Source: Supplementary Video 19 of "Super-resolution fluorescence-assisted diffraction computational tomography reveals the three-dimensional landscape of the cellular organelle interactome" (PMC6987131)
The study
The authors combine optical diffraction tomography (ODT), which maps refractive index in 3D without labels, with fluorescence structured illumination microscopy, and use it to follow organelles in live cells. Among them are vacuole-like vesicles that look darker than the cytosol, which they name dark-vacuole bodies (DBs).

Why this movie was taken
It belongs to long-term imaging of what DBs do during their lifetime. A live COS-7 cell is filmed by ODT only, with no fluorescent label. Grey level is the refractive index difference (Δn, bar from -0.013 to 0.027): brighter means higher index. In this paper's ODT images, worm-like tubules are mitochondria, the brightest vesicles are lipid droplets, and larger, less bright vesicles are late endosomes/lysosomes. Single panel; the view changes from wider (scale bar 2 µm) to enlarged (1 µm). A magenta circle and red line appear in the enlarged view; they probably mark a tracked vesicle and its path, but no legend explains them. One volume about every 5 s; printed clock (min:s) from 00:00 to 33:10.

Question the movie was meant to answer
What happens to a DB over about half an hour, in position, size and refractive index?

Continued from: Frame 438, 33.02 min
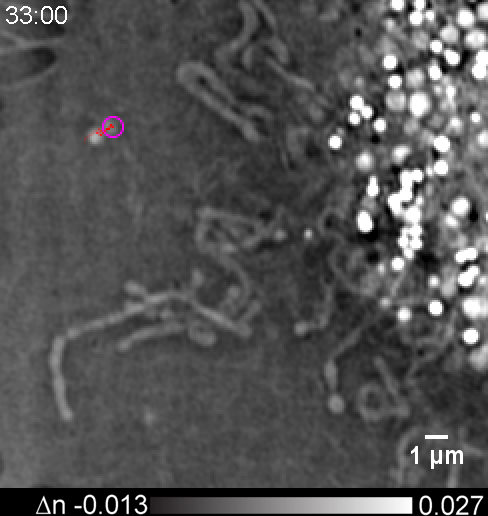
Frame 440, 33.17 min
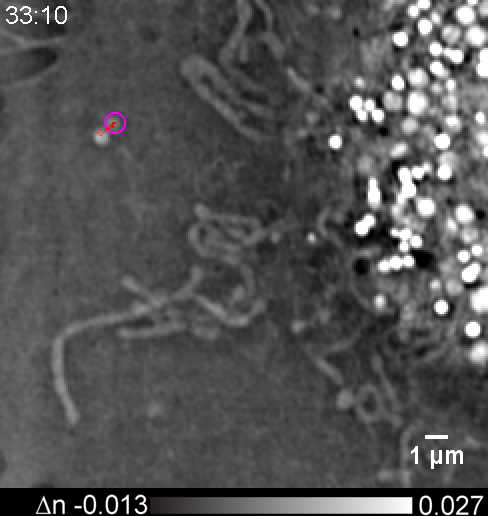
The tracked DB ends the movie nearly at rest, jittering about 0.2 µm in 10 s, with the dense vesicle still 0.9–1 µm away and no visible fusion. Over half an hour it has gone from the droplet cluster to organelle-poor cytoplasm roughly 10 µm away, through directed runs, pauses and reversals that best fit intermittent motor transport. On the way it paled in steps, narrowed, and turned from darker to denser than the cytosol at about 11:00, where it has stayed. A lumen that concentrates as the vesicle matures fits this, unless the marker passed to another vesicle at the crossing.

At the cluster border, a round DB about 0.7 µm wide regains its darkness by 33:05 and stays sharp at 33:10. This supports a depth shift, rather than collapse or filling, behind the paling at 33:00. Beside it, packed lipid droplets spread into a row within seconds, so they were touching rather than coalesced.

The long mitochondrion's sharp bend relaxes into a curve with no gap at the new junction, modestly strengthening the case for fusion.

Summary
This COS-7 cell packs lipid droplets, late endosomes/lysosomes and dark-vacuole bodies (DBs) beside its nucleus, while mitochondria loop into the outer cytoplasm. The tracked DB, a dilute compartment about 0.9 µm wide, jostles at the cluster edge until about 01:15. It then moves outward in bursts: nearly 6 µm by 02:00, about 7 µm between 05:05 and 07:25, and 4 µm between 10:05 and 11:05. Pauses and reversals separate these bursts, so intermittent kinesin and dynein pulling along microtubules is the likeliest mechanism, with cytoplasmic flow adding to some drifts. As it travels it loses its darkness: half its contrast near 07:00, the rest by 11:00, after which the marked body is a faint vesicle denser than the cytosol to the end. It wanders sideways in organelle-poor cytoplasm, turns inward after 20:25, and ends about 10 µm from the droplets at 33:10, beside a dense vesicle. Other DBs stay dark near the cluster, with some touching and separating (32:00–32:30). Droplets regroup without visible coalescence. Mitochondria coil, straighten and apparently join or split, but remain tubular. No labels or inhibitors identify the motors.

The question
Position: the DB leaves the cluster edge (00:00–01:15), travels outward with pauses (01:15–12:25), wanders, and partly returns (20:25–33:10). Size: it narrows from about 0.9 µm to 0.65–0.7 µm by 09:40; later its faint outline lies against the marker and cannot be measured well. Refractive index: it starts at least 0.011 below the cytosol. Two short losses of contrast (03:25–03:40 and 04:45–05:05) reverse and fit movement in depth. From about 07:00 the paling is lasting: roughly 0.006 below the cytosol at 09:40, equal to it at about 11:00, 0.002 above by 11:10 and 0.004–0.005 above from about 14:00 to 33:10. Nearby mitochondria keep their contrast while the DB pales, which argues against a general focus shift. Shrinkage with a rising index points to water loss and concentration of the lumen, as in macrophage macropinosomes (PMC9203271), perhaps with added content. The weak link is 10:55–11:10, when the marker could have passed to a neighbouring vesicle. No visible fusion or collapse marks an end.

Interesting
1. The tracked DB turns from dilute to denser than the cytosol while leaving the nucleus, and another DB also pales after moving out (20:00–21:30), whereas cluster DBs stay dark. Maturation may therefore be tied to position or to each vesicle's own age. Confidence is moderate for the paling and lower for the final dense state. Following index and volume through full 3D stacks, with a fluid-phase dye and block of luminal ion export, would test it.

2. The tracked DB and a dense vesicle stay within 0.7–1 µm at 29:55–31:15 and again from 32:15 to the end, changing places without visible fusion; in between, the vesicle is left more than 3 µm behind and returns. They may share a microtubule or make brief contacts that transfer material. The repeated pairing is well supported; interaction is not. Dual labelling of endosomes/lysosomes and microtubules, luminal dye transfer, and nocodazole would test it.

3. An outer mitochondrial rod appears to part from its neighbour from 30:00, touches it at 30:40, separates again from 30:50 and joins a neighbouring tubule at 32:55, with no gap at 33:10. Fission and end-to-end fusion within three minutes would mean rapid network remodelling. Confidence is moderate for fusion and lower for fission, since overlap and depth mimic both. Photoactivatable matrix GFP spreading across the junction, plus Drp1 and mitofusin perturbation, would test it.

